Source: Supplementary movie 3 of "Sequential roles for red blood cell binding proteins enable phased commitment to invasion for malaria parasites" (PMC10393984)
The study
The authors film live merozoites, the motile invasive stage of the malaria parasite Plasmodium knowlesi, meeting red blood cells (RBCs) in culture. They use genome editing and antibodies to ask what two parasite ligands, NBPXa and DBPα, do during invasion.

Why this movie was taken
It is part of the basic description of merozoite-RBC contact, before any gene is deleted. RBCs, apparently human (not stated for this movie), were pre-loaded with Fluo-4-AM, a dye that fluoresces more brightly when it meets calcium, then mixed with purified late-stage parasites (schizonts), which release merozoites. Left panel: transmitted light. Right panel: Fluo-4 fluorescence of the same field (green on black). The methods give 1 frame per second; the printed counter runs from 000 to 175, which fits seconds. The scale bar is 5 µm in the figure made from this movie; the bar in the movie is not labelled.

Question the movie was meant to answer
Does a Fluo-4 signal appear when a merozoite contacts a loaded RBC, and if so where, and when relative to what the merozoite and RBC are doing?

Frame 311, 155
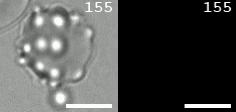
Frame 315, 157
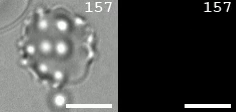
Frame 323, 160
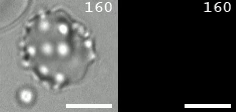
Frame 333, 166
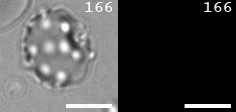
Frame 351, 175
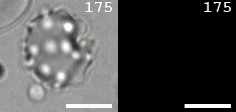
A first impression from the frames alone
A deep fold partitions the parasite-side edge, with the Fluo-4 focus and a rounded contour on its outer side. Seen: from 160 to 164 a dark curved fold runs from the upper spicule toward the new spicule and persists to 175. Outside it lie a rounded contour about 1.2 µm across, a ragged ridge and the intermittent Fluo-4 focus; this zone looks pale, closer to the medium than the cell body does. Inference: the contracting RBC may be squeezing the parasite or vacuole into a haemoglobin-poor lobe, a possible first step of extrusion, or a bleb may be forming where the membrane was altered by entry. Neither outcome is reached before the movie ends.

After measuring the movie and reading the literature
Invaded red cell puckers where parasite sits
In one filmed red blood cell that had just been invaded, shrinkage into a spiky shape folded the rim beside the malaria parasite's dye spot into a dark groove with a small rounded patch outside it; some but not all invaded cells in two other movies fold in a similar way, and this parasite was not seen to leave before filming ended.

What cannot be tested comes first. The movie has no parasite or membrane label, no haemoglobin absorption image and one focal plane, and it stops at 175 s. Whether the parasite lies in the lobe, whether the lobe lacks haemoglobin, and whether anything is expelled are therefore open.

What is seen, in one cell: after P. knowlesi entry the host stays smooth, then crenates. Between clock 160 and 164 a dark groove deepens beside the upper spicule; its darkest pixel falls from 85 to 39 against a background near 152, and stays at 38-55. Part of the darkness is the older spicule halo. Outside the groove is a rounded contour about 1.3 µm across. The Fluo-4 focus is outside the darkest line in 7 of 7 measurable frames out of about 15, but in two of these it touches the ring's inner margin. It seems nearer the edge than before, by a rough outline only. The observation stands.

The proposed meaning is not supported. The pale patch already matched the medium at frames 281-299, before the fold, and contrast here is mostly refraction. Nothing leaves the cell before the end.

Other movies narrow the claim. In movie 4, which the text cites for macaque-cell deformation, I could follow the entry side in three cells: two developed a beaded groove there, and one stayed round and smooth. Another movie 4 cell keeps such a fold for about 70 s with no departing body noticed, and a movie 5 DMSO cell shows the shape, but their entry sites were not established. A second movie 5 cell shows none. In movie 3 itself the first large spicules form away from the parasite. Puckering near the parasite is thus recurrent but not universal, and the cells were picked by eye.

The best explanation is ordinary echinocytosis: a contracting membrane buckles around a peripheral parasite or altered entry membrane. That mechanism is inferred. A bleb is possible; a tilted rim probably adds shading. Extrusion is known from cholesterol-depleted cells with P. falciparum (PMC8206130) and SUB2-null parasites (PMC7723409), but is not shown here.

The source paper mentions echinocytosis generally; Fig. 1d stops at 20 s, Supplementary Fig. 1 times steps only up to internalisation, and Fig. 3 does not analyse the fold. Crenation after invasion is well described. What remains new is one detail: a parasite-side groove with the dye focus outside it. Its value is small unless a blinded, membrane-labelled count ties crease position to entry site.

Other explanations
1. First step of extrusion in a haemoglobin-poor lobe (first reader). For: focus ends nearer the edge (weakly); ejection after full entry and echinocytosis is documented in treated cells. Against: no exit by 175 s; patch equally pale before the fold; cell D in movie 4 keeps a similar fold from frame 421 to 1141, about 70 s, with no departing body noticed. About 7%. 2. A bleb at the entry-altered membrane with the parasite separate. For: rounded outline, ragged ridge. Against: the focus lies on or beside it. About 15%, may coexist. 3. Tilted or folded rim with optical shading. For: contrast is refraction-dominated, spicules near 250 and halos below 100. Probably explains most of the paleness; about 40% as a major contributor, not exclusive. 4. Duplicated frames or compression: rejected as sole cause, since the structure lasts about 15 real frames.

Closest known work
Nearest: PMC8206130 (opened, passages). P. falciparum in lattice light-sheet: echinocyte transformation begins after entry, and with MβCD treatment a merozoite is ejected after internalisation and echinocytosis. Same: host contracts and crenates after entry. Differs: species, 3D membrane label, and an ejection actually seen. Left as new: a parasite-side groove with the dye focus outside it, in one P. knowlesi event. PMC4344246 (opened, passages): echinocytosis after 73-92% of invasions in four strains, 31-38 s after entry; same process, no fold in passages read. PMC7723409 (opened, passages): SUB2-null invasion with echinocytosis, then lysis and sometimes ejection; neither is seen here. PMC6033891 (opened by keyword, no match): P. knowlesi merozoites and human RBCs.

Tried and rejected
Grey level as evidence of low haemoglobin: rejected, patch was equally pale before the fold. Duplicate frames as the cause: rejected. Outline segmentation includes halo and neighbouring objects, so edge distances are rough. A darkest-pixel measure in movie 4 gives mostly 45-101 against medians 138-149, but cannot tell fold from parasite, and cells were chosen by eye. Entry side against groove side was checked by eye in movie 4: 2 of 3, so a universal pattern is rejected. Nine literature searches returned no title or opening on a parasite-side fold; PMC11189555 had no match for the terms searched.

